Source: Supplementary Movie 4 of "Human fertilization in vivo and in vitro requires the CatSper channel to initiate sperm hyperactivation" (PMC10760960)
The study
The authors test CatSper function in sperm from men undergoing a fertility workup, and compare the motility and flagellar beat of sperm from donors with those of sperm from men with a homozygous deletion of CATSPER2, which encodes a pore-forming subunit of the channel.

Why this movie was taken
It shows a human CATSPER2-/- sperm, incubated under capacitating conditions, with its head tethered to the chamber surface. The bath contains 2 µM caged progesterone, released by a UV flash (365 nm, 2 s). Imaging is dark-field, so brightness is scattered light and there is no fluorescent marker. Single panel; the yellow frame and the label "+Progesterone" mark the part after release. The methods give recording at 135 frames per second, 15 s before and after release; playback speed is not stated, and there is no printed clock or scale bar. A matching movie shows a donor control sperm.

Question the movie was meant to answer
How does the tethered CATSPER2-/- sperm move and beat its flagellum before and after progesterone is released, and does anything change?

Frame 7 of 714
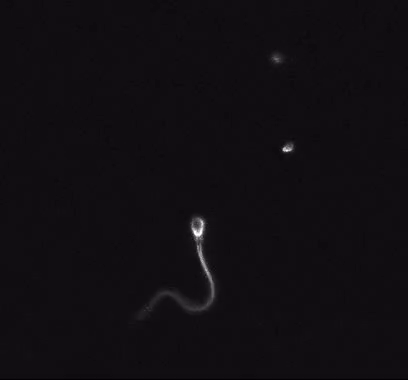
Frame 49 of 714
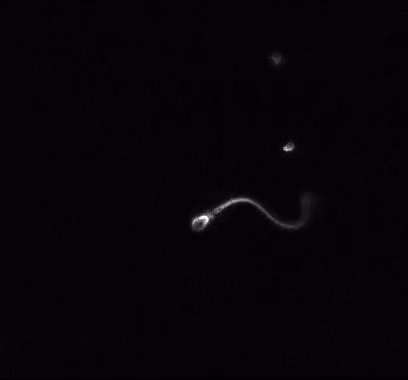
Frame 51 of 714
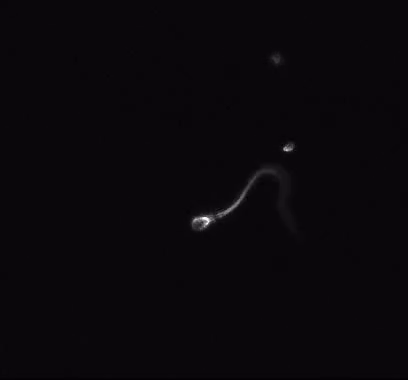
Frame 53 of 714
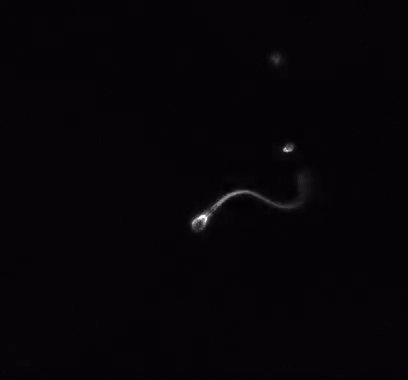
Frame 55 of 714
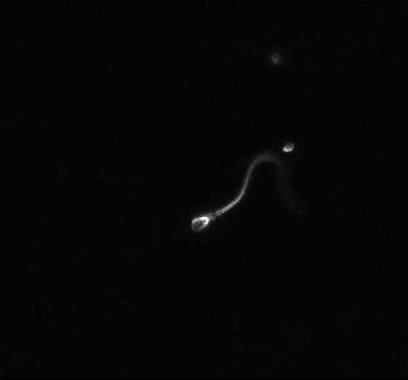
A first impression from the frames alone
Turning without CatSper is almost isochronous: about 141 movie frames per turn before, across and after progesterone release. Seen: the head-midpiece axis returns to nearly the same orientation at frames 7, 148, 289, 430 and 713. That is one turn per 141 frames before release, across release and after it, then two turns in 283 frames. Within-beat rocking limits precision to several frames per turn, and the contact-sheet spacing limits which matches can be found. Known: turning a tethered sperm needs a time-averaged torque from a beat that is not mirror-symmetric. Inference: the torque-producing asymmetry is held very constant over about five turns with no working CatSper, and the tether acts as a low-friction pivot with no stall at any angle. This is a tighter statement of non-response than the lack of hyperactivated-looking shapes, because a small sustained change in torque would build up as a lag or lead of whole tens of degrees.

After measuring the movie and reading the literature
Sperm lacking CatSper keeps turning through progesterone
One human sperm without the CatSper calcium channel, stuck down by its head, kept turning at nearly the same speed before and after progesterone was released, which the source paper already measured in nine such cells.

Tests that could not be run come first. There is one null cell on film, so repetition is untested; release of progesterone in this recording cannot be verified; torque and drag cannot be separated; and the decoded frames sample the beat too sparsely to read its frequency.

A sperm stuck down by its head pivots, because each beat leaves a little unbalanced torque. In most donor sperm progesterone opens CatSper and the pivoting speeds up. Does a sperm without CatSper really turn like clockwork across progesterone release?

In the one null cell, the midpiece makes about five turns in one direction, at 140 frames per turn before the label and 138 after. Four ways of measuring the angle agree, and the five poses the first reader matched are true matches within about 14 degrees. Speed does not change at the label, and the small overall difference is what chance gives (p=0.68). A 10% step would have stood out; a 5% step would not. Both donor cells in the partner movie speed up two- to threefold by the same measure. The observation is confirmed, with 'almost' doing real work: turns last 134-147 frames, speed wanders by about 6%, and the largest change falls near frame 611. A simulation with perfectly constant turning shows that sparse sampling alone can give about half of that wander. The rocking is somewhat larger after release, but irregularly so.

The interpretation is partly supported. Turning continues without CatSper in this cell and has no stall. That torque is unusually constant is not shown: before release the null is steadier than both donors, but after release the ranking depends on how slow trends are handled. Nor is every null cell a steady turner, as at least two of nine in Supplementary Figure 8C scarcely rotate.

The source paper already reports the finding. The text states that progesterone left rotation velocity unchanged in null sperm and cites this movie. Figure 7B plots angle and slope, Supplementary Figure 8C gives nine null and nine donor cells, and Figure 8E shows unchanged beat asymmetry. PMC5680276 had linked this rotation to the second harmonic of the beat, with smoothly varying speed that progesterone raises. What is left is a five-turn trace of one cell instead of 300 ms: a longer look at an ordinary, already published lack of response. I put that reading at about 90%.

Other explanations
1) Progesterone was not released in this recording: not testable from the movie (no flash visible); about 0.05.
2) A real progesterone effect below about 10%: not excluded by the local test. The full difference (2%) is no larger than chance (p=0.68); about 0.05.
3) Looped or duplicated footage: decoded images always differ and turns differ by up to 13 frames; under 0.02. The angle also runs on without a jump across the label.
4) Chance pose matches on the contact sheet: excluded, since the whole trace gives the same period.
5) CatSper loss makes turning unusually regular (an added claim): about 0.08. For: before release, CV after removing the trend is 3.9% in the null and 13.4% in both donors. Mixed after release: 2.6-3.4% in the null against 2.9-5.6% in the donors. Against: untrended late CV is 7.8% in the null and 3.7-5.3% in the donors. One null and two donor cells cannot decide.

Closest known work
PMC10760960 (source, opened in parts): same genotype, same measure and same result in 9 cells; only the multi-turn trace is not plotted.
PMC5680276 (opened in parts): tethered human sperm rotate at 0-0.5 Hz, varying smoothly, set by the second harmonic of the beat and raised by uncaged progesterone; no CatSper-null cells in the passages read.
Ref. 44 of the source (CatSper loss does not affect rotational motion) could not be opened: the id I recalled (PMC7024840) is not in the collection.
Left as new: only a five-turn trace of one null cell.

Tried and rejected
Slope break or step at the label: none above the roughly 10% detection limit. Angle-locked stall: none. Greater steadiness as a null trait: the direction depends on window and detrending after release, and the number of cells is too small. Conversion to deg/s or beat frequency: rejected, since the playback scale is unknown and rocking is at the sampling limit. Change in rocking size: larger after release on average, but irregular and aliased. Side observation, not pursued: one donor cell reverses near frame 507 while its head looks elongated and part of its flagellum leaves focus, possibly by rolling over.

